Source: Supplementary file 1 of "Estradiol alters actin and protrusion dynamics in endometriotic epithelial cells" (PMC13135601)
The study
The authors film live 12Z cells, a human endometriotic epithelial cell line, by lattice lightsheet microscopy, and test whether the hormone 17β-estradiol (10 nM, for 15 min or 24 h, against an ethanol vehicle) affects cell shape, membrane protrusions and actin movement.

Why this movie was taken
It is an example of the imaging, showing one cell on a collagen I-coated coverslip, kept at 37 °C. The caption does not say whether this cell had estradiol, vehicle or neither. The cell was transfected by electroporation with LifeAct-GFP, which labels actin (mainly filaments, with some background from unpolymerised actin); brighter grey means more signal. Single panel, one channel. Each frame is a maximum intensity projection of a 3D stack (slices 0.2 µm), so height is flattened. Frames are about 10 s apart, for about 1 h; the printed clock runs from 00:00 to 00:59, read as hours:minutes. Scale bar 20 µm.

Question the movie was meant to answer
How do the cell's outline, its protrusions and its actin behave over an hour?

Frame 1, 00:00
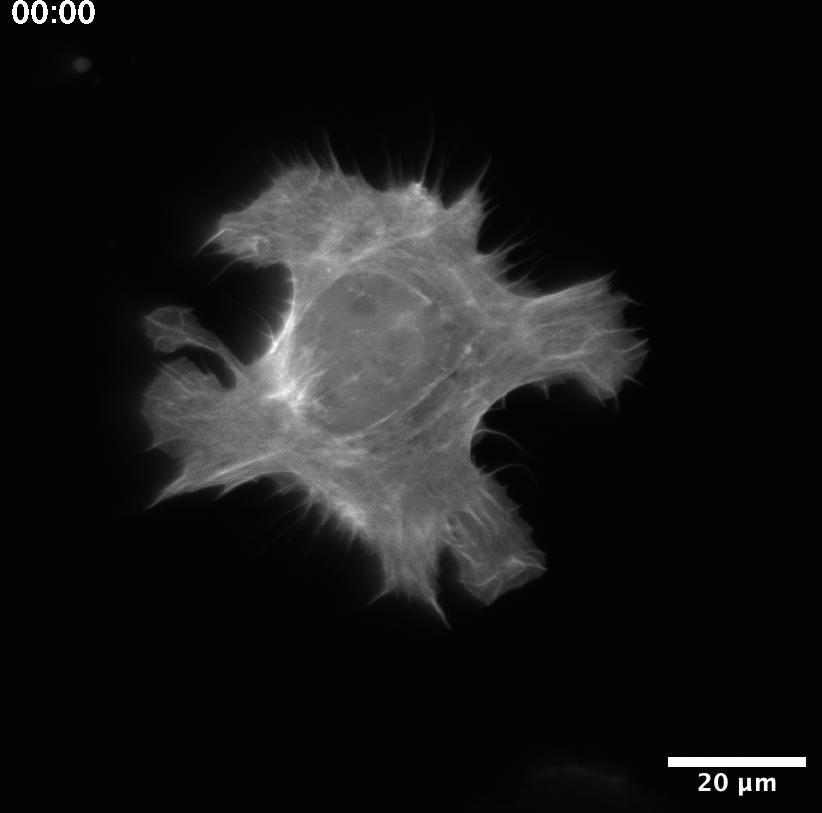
This is a single human endometriotic epithelial cell gripping collagen I, probably through integrin adhesions that the LifeAct-GFP label does not show. In cells like this, Arp2/3-branched actin pushes out thin lamellipodia and parallel bundles push out filopodia, while myosin II pulls on bundles and arcs anchored at adhesions. Whether an edge advances, stalls or retracts depends on the balance of polymerisation, rearward actin flow and grip. The hour of filming will show that balance around the whole outline; the study asks whether estradiol shifts it, but this cell's treatment is not stated.

At the start the cell is well spread, about 70 µm across and 2,700 µm² in area, and multipolar, with no single front. Several fan-shaped lobes reach out in different directions, and smooth concave edges span the gaps between them, as expected of a contractile edge under tension between anchored lobes. Actin is densest along the concave edge beside the nucleus, where bundles converge, probably a contractile region; the projection keeps only the brightest layer, so it cannot say at what height these bundles lie. Longitudinal bundles run into the right-hand lobe, and ridges near the tip of the lower-right lobe may be folds or ruffles. Fine spikes several micrometres long fringe much of the margin; one frame cannot separate growing filopodia from retraction fibres. The large oval nucleus appears as a dimmer area bordered by actin bundles.

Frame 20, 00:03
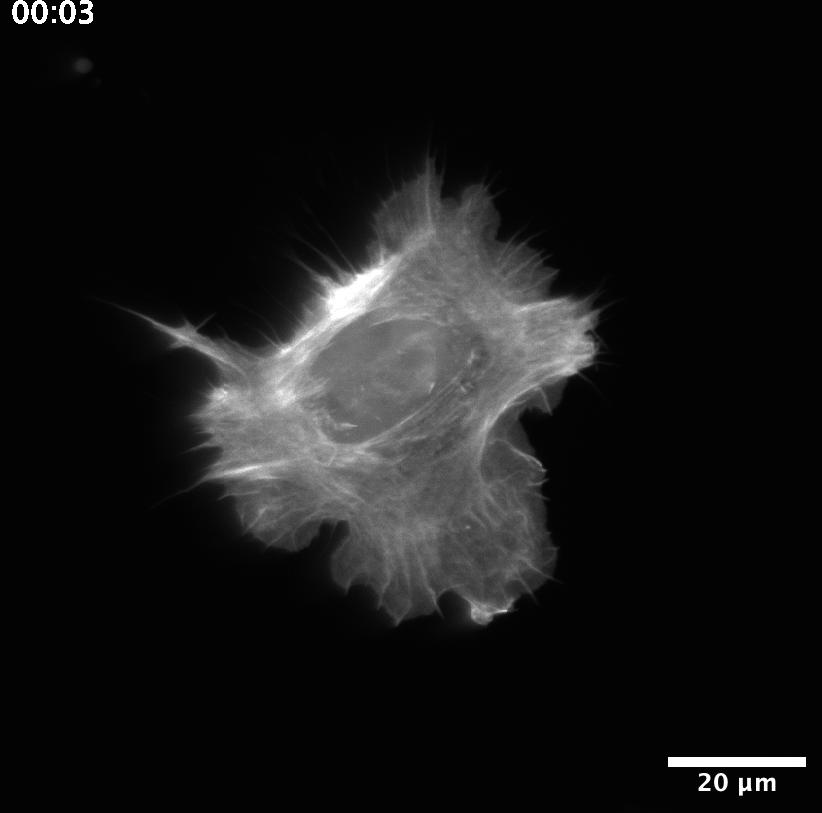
The cell is pulling in its upper-left lobe while spreading along its lower side, so it is redistributing its area rather than simply shrinking. The lobe holds almost steady at first, then its edge retreats roughly 15 µm, mostly between the first and third minutes. Adhesions there probably failed under myosin II tension. LifeAct signal rises as the lobe shortens into a dense band beside the nucleus, consistent with its existing actin being packed and piled up, although added polymerisation is possible. Long straight spikes left outside this retreating edge are best read as retraction fibres, still attached to the collagen.

The left and right lobes shorten by several micrometres, and the small left paddle narrows to a spike. Meanwhile thin, probably Arp2/3-driven lamellipodia fill the lower-right concavity, spread along the lower margin and appear at the top. The nucleus becomes narrower and more elongated alongside the actin band, suggesting that it is being squeezed or pulled by the rearranging cytoskeleton.

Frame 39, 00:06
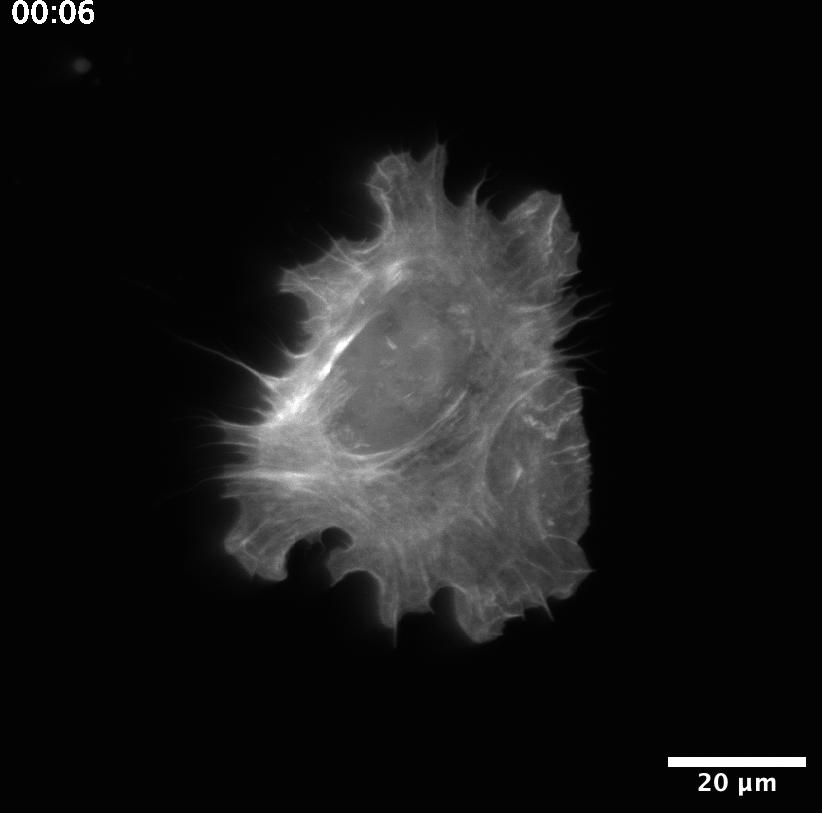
The cell now spreads along its right side while its left side pulls in, so a protrusive side is emerging, though the top and lower-left lobes also extend. Lamellipodia fill the right-hand concavity, advancing about 6-9 µm in three minutes, and a new fan grows at the upper right. The old concave bundle remains as an arc inside, so the sheet was built out beyond it, not by dissolving it. A bright ridge forms at this edge, then lies several micrometres behind it and breaks up, probably a ruffle folding back where the sheet gripped poorly. The right lobe between the fans shortens, leaving spikes.

On the left, the thin process shortens by about 13 µm into a bright actin knot, trailing a retraction fibre. The dense upper-left band disperses and small lamellipodia emerge there, so that retraction was reversible. A bundle brightens against the nucleus's left edge, yet the nucleus becomes rounder, suggesting that its earlier deformation has partly relaxed.

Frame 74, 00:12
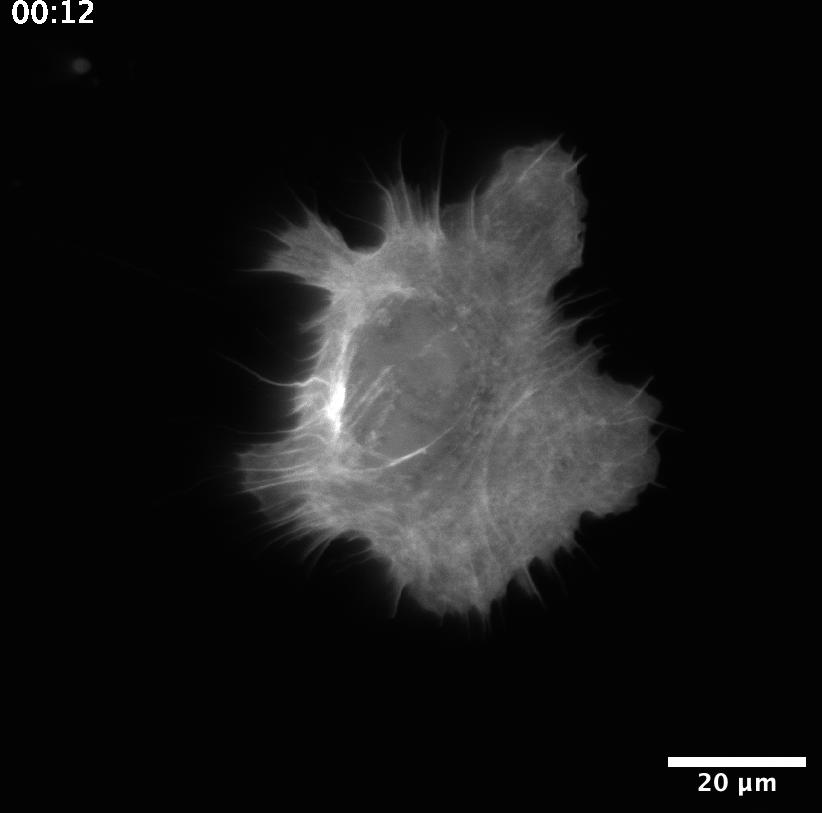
The cell strengthens its right-hand protrusive side and withdraws much of the rest, moving toward polarity, though it still has two competing fronts. The right sheet advances about 10 µm, some 7 µm of it in the first three minutes, and has nearly stalled by the end, while the upper-right fan extends about 8 µm. Their ruffle-like ridges largely vanish and the right sheet's actin becomes more uniform, perhaps because better grip leaves less membrane folding back.

The lobes that were extending now give way, mostly after about 00:09: the lower-left one retracts about 9 µm and the top one about 4-6 µm, leaving spikes best read as retraction fibres. The lower fan first gains about 2 µm, until about 00:08, and then loses about 6 µm. The upper-left paddle first spreads, then frays into ribs, while a small sheet fills between spikes at lower left.

The left bundle condenses into a bright knot, then lengthens along the nucleus, fitting myosin-driven contraction followed by rearrangement. The nucleus becomes rounder but barely moves, so spreading outpaces its transport. Fine parallel bundles appear across it, above or below, possibly a forming actin cap.

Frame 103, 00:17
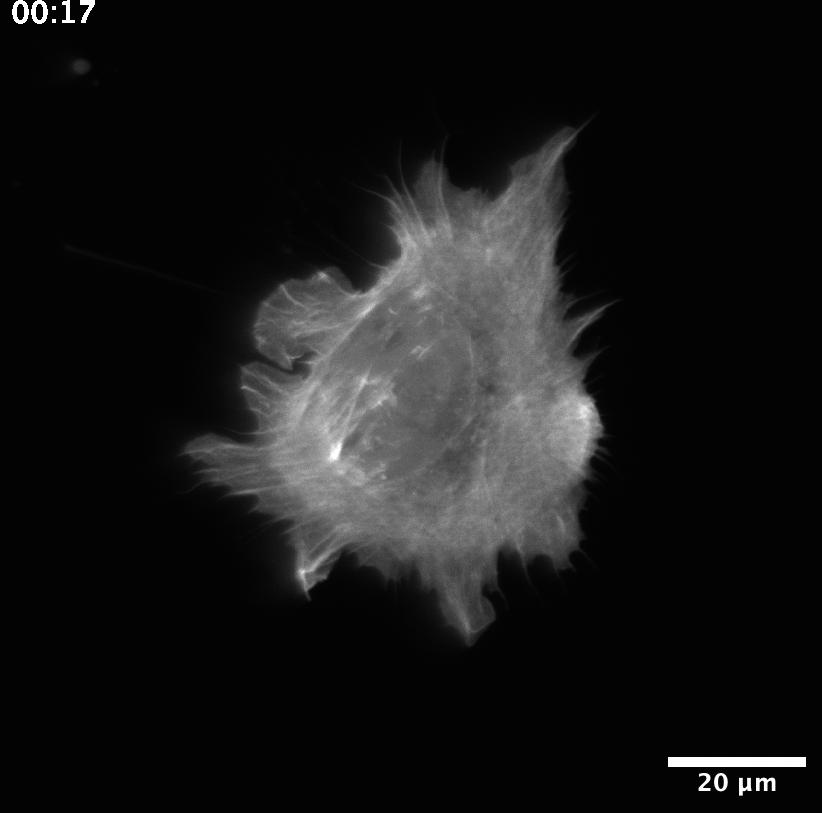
The cell is reversing the polarity suggested earlier: its right-hand front collapses while the left side resumes protrusion, so that front was not a stable commitment. The right sheet gives way from below: its lower part starts to recede at about 00:13, while its middle and upper parts hold until about 00:15 and then retract 6-8 µm in two minutes, LifeAct brightening along the shortening edge as actin piles up or ruffles there. Grip probably failed progressively against myosin pull. The upper-right fan narrows to a point, apparently held at its tip.

On the left, the upper paddle contracts within about a minute into a very bright actin knot. A thin lamellipodium then emerges outside it and grows into a ribbed fan as the knot disperses, perhaps reusing its actin. The lower-left lobe extends steadily by about 9 µm, and narrower processes grow along the lower margin.

The bundle beside the nucleus thins and comes to lie across its dim area. Probably the nucleus widened leftward as tension eased, although the bundle may have slid over it.

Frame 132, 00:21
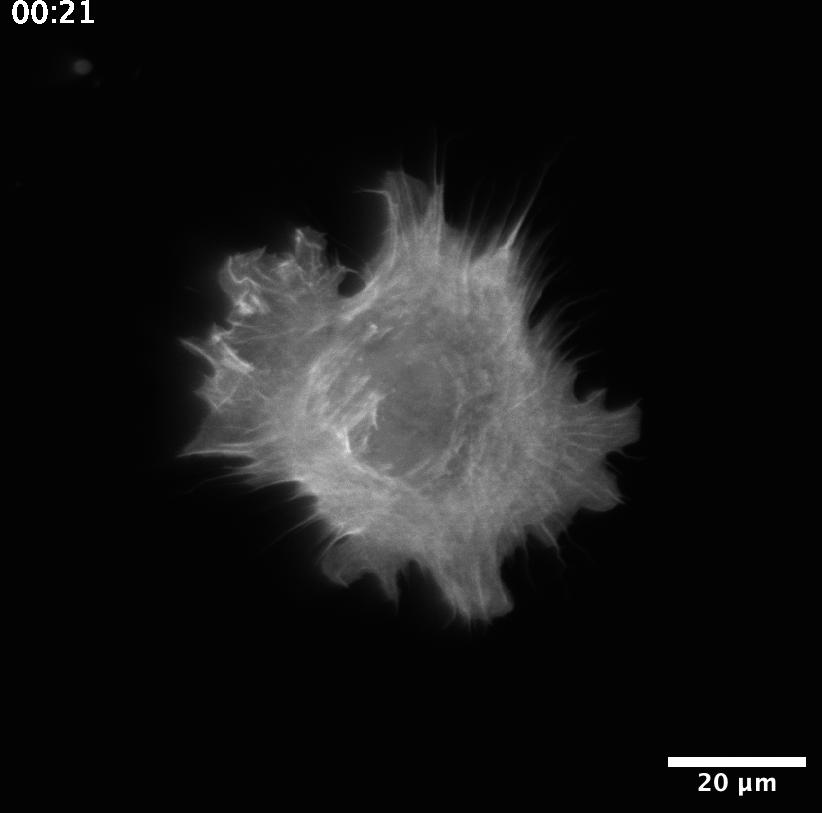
The cell returns to two opposed fronts, left and lower right, while the upper-right fan between them collapses. On the left, the two neighbouring fans merge within about a minute into one broad lobe, which then advances roughly 5-8 µm. Bright, constantly reshaping folds along its rim are probably ruffles, where Arp2/3-driven growth outruns grip.

The bright right-hand edge disperses by about 00:18. A thin, ribbed lamellipodium then grows out about 6 µm, mostly by 00:21, so that collapse was a pause rather than a lost front.

The upper-right fan keeps its tip until about 00:19, narrowing, then retreats by some 15-20 µm and leaves long retraction fibres. That fits anchorage giving way under myosin tension. The small lower-left process also withdraws, while a new sheet spreads beside it.

The knot beside the nucleus loosens into short parallel bundles, suggesting locally easing contraction. The dim area is now rounder, which weakens the earlier idea that the nucleus widened leftward.

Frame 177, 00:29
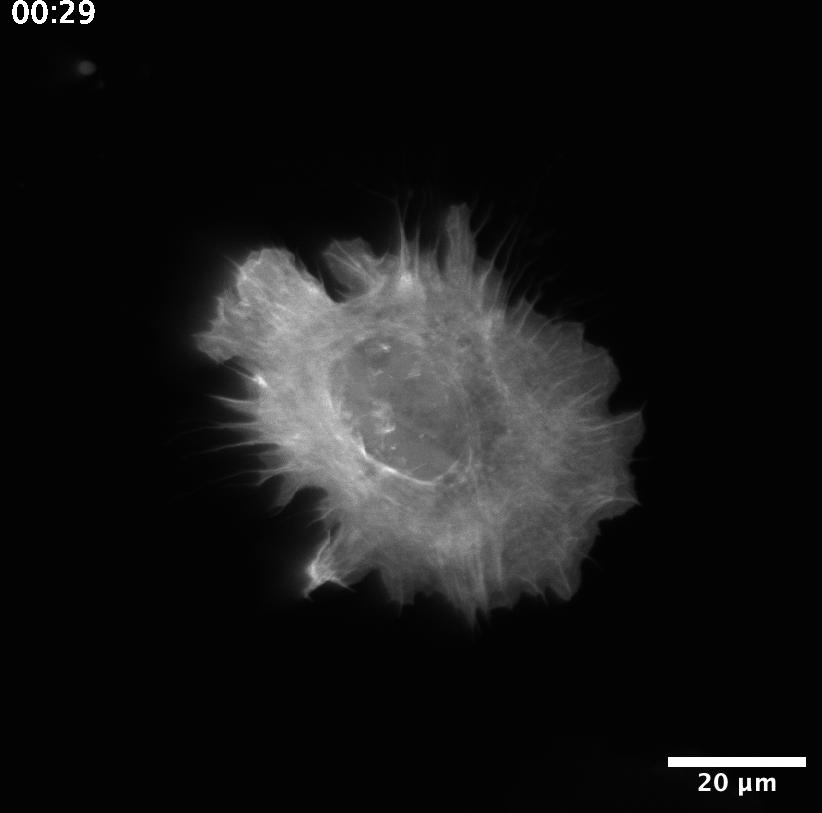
The cell now commits more area to its right side, where the separate lobes join into one broad, continuous front, but only after losing ground there first. Until about 00:25 the upper and middle parts of the right edge recede by roughly 3-5 µm while the lower right advances about 4 µm; lamellipodia then fill the gaps, and the upper-right edge advances about 7 µm by 00:29. This edge has few bright folds, perhaps because new actin is gripping well.

The left lobe's ruffles fade as its upper part flattens and extends about 7 µm by about 00:26; it holds for some two minutes, then narrows, shortens by about as much and brightens. Its lower part withdraws by about 7 µm and the top lobe by about 9 µm, both leaving probable retraction fibres, although a small sheet emerges beside the top lobe late on. The lower-left process contracts to a bright knot.

The bundles beside the nucleus break into short, fading pieces while an actin arc brightens along its lower border. This uncovers a wider oval nucleus, so the rounder dim area at 00:21 was probably only its uncovered part, and the bundles lay over or under it.

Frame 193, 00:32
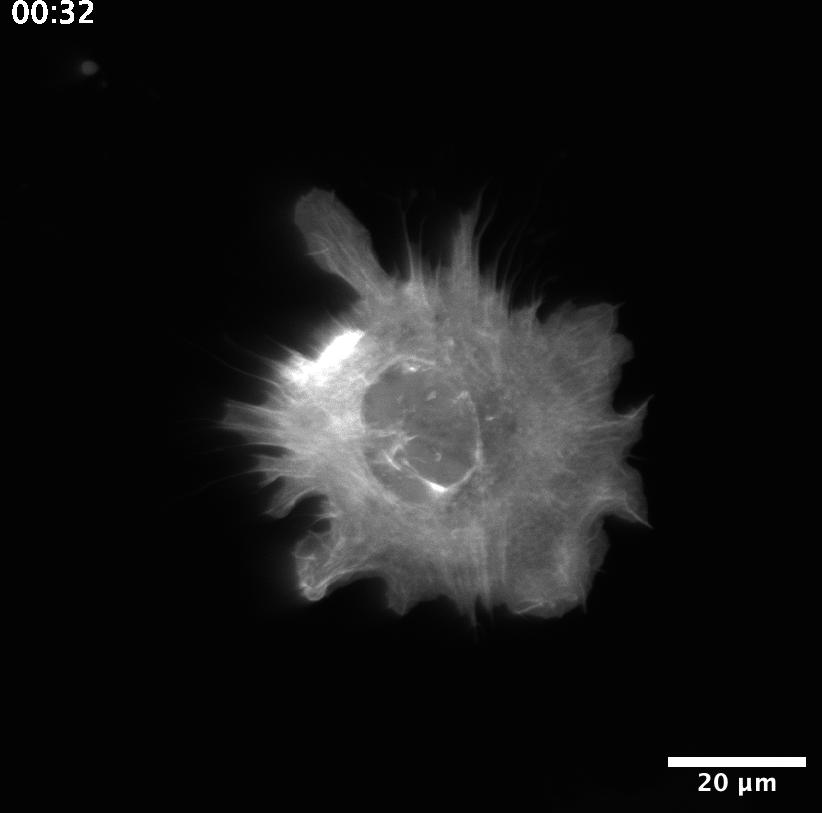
The cell withdraws most of its upper-left lobe while its neighbour takes over, so protrusion passes between adjacent sites. The lobe's edge retreats roughly 15 µm over three minutes. LifeAct brightens first where it meets the neighbouring sheet, then along the shortening edge, consistent with actin piling up under myosin contraction, perhaps with added polymerisation. Meanwhile the small sheet advances about 8 µm into a ribbed finger; membrane or actin freed by the retracting lobe might help, but the timing alone cannot show this.

The right front becomes scalloped again: its upper part advances about 5 µm, but notches deepen between pointed, probably anchored tips, so the continuous front was temporary. Folds, probably ruffles, brighten at lower right. The lower-left knot reopens into a small sheet with a folded rim.

The nuclear area's left border shifts inward about 4 µm and its upper border about 3 µm, while its right and lower borders move a little the same way. The nucleus is therefore probably being displaced toward the lower right, away from the retracting lobe, though covering actin could add to the change. The perinuclear arc now crosses its lower part, so it probably lies over or under the nucleus rather than at its edge.

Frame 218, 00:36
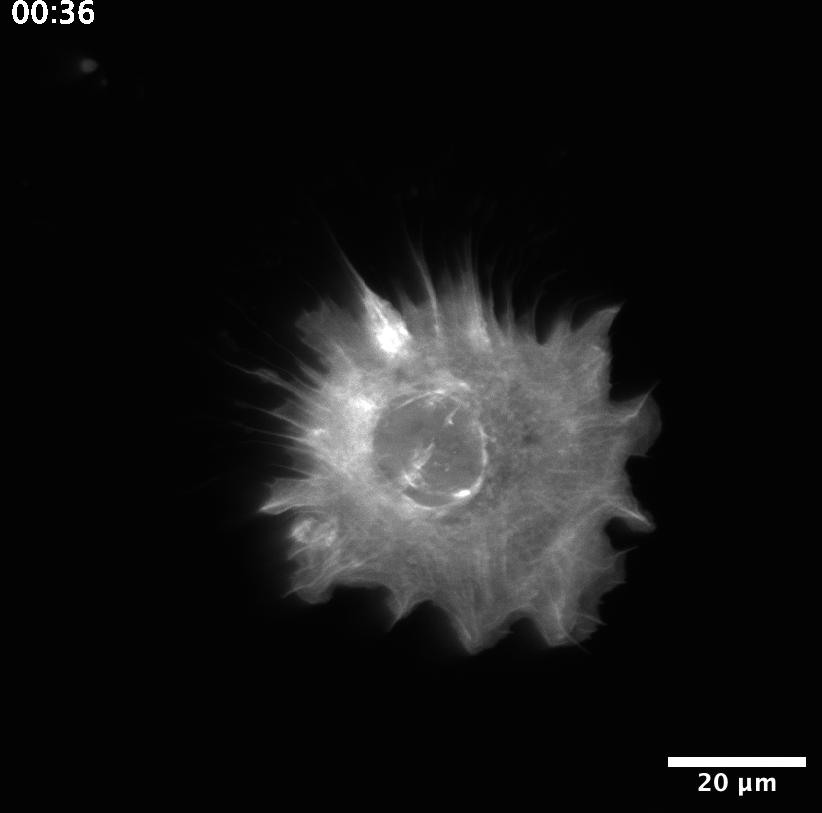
The cell now gives up the upper-left finger it had just built, while protrusion shifts to its flank and to the lower side. The finger lengthens slightly at first, narrows from about 00:33, then retreats roughly 15 µm, mostly after 00:34. Its lengthwise bundles brighten before collapsing into a knot at its base, leaving a long fibre. Narrowing before shortening suggests that the sides lost their grip first and the tip adhesions then yielded to myosin pull.

The neighbouring bright band disperses by about 00:34, and a thin lamellipodium then spreads outside it, the same collapse-then-regrowth seen earlier on this side. The left processes and the top lobe withdraw to fibres.

Below, pointed lobes advance about 4-5 µm with concave edges between them, while a small rounded sheet grows on the right. At lower left the sheet broadens as its folds move inward, fitting ruffles carried rearward.

The nuclear area becomes rounder as its upper border moves inward about 4 µm; the nucleus may have rounded, or actin may cover part of it.

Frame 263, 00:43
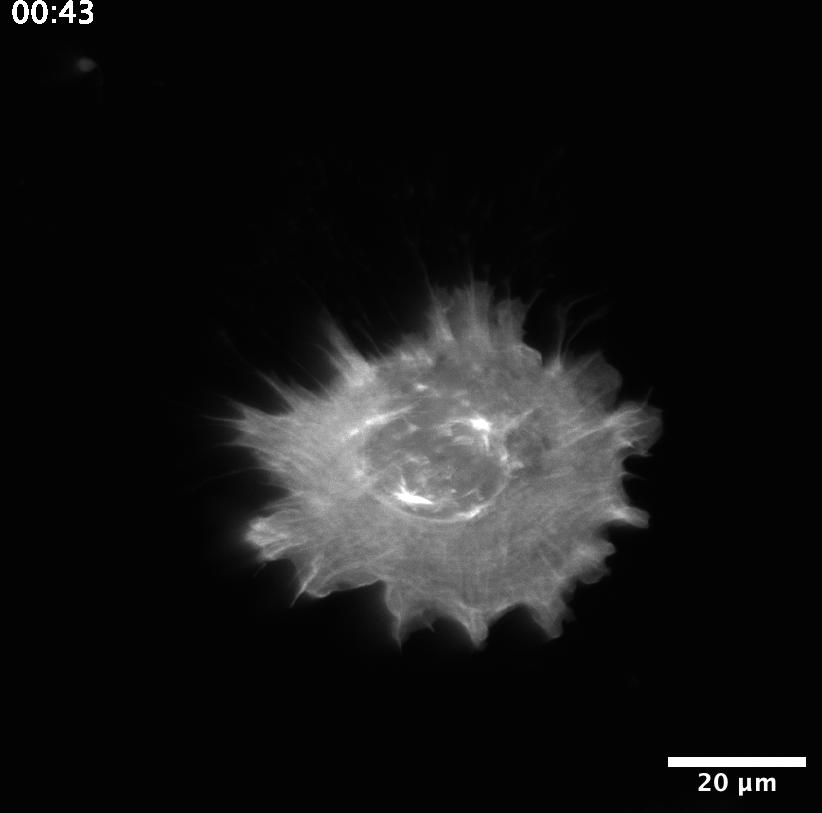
The cell again passes protrusion between neighbouring sites, now from its upper-left flank to its left side. A lamellipodium fills between the left-hand spikes and advances about 8 µm by 00:39, showing that old fibres do not prevent regrowth. It gains another 2-3 µm more slowly until about 00:41, then tapers and shortens slightly as lengthwise bundles converge, while the upper-left flank withdraws about 5 µm.

The knot from the collapsed finger compacts by 00:37, then shrinks and dims while it drifts about 4 µm inward. The nuclear area shifts a similar distance, so the knot is probably carried along with the cell body rather than held at the collagen. Its fading fits filament disassembly, perhaps by cofilin, although gradual spreading is possible.

The upper-right corner retreats roughly 8 µm, leaving curved, slackened fibres; small sheets then emerge at its base and at the top. The lower-right margin recedes a few micrometres, deepening its scallops.

The nuclear area widens from about 16 to 21 µm as its right-hand arc breaks up and short bundles brighten across it. The nucleus may be stretching along the left-right axis, but the arc may also have hidden part of it, which weakens the earlier suggestion that it had rounded.

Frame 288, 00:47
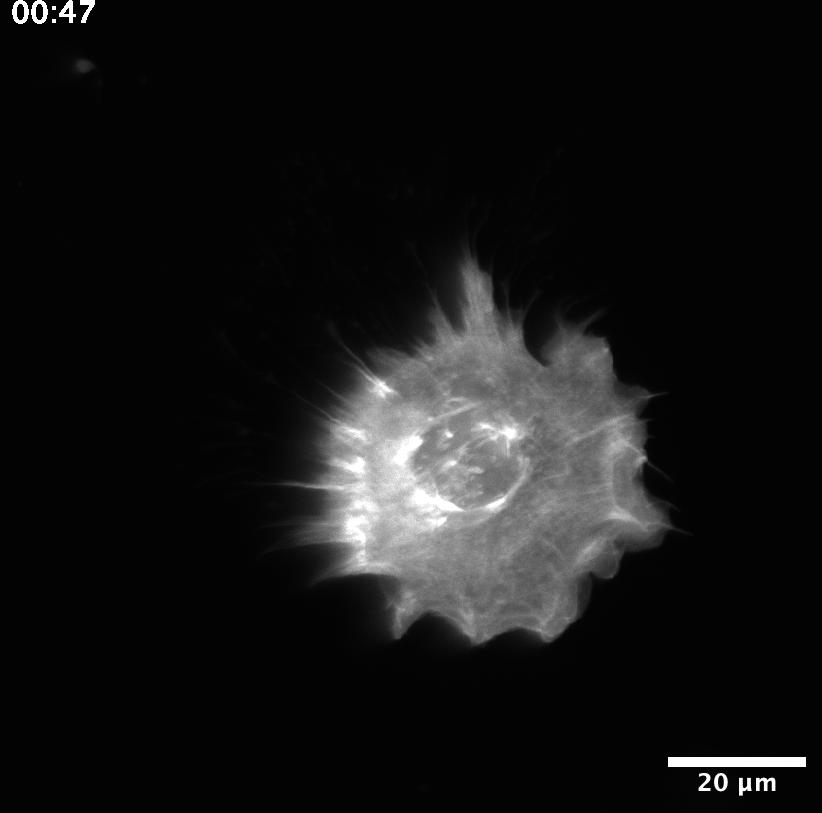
The cell now pulls in most of its left side, becoming more compact and polarised: the left acts as a rear while the right keeps spreading. The upper part of the left lobe goes first, retreating about 12-14 µm, and the paddle below follows by 8-10 µm, mostly after 00:45, leaving probable retraction fibres. LifeAct signal rises across this side, with bright patches at the bases of the fibres, fitting actin being packed together as myosin pulls against the remaining anchors.

The nuclear area shifts about 5 µm rightward and narrows back to roughly 16 µm, mostly after 00:45. Both borders and the bundles across it move the same way, so this is probably true displacement, pushed or pulled by the retracting rear, with some change in shape or actin cover. Dense actin begins to collect along its left and lower-left borders.

Lamellipodia fill the right-hand notches by 3-5 µm, leaving actin arcs behind the new edge. The top lobe extends about 8 µm by 00:46, narrowing to a finger that starts to shorten, as the collapsed finger did earlier.

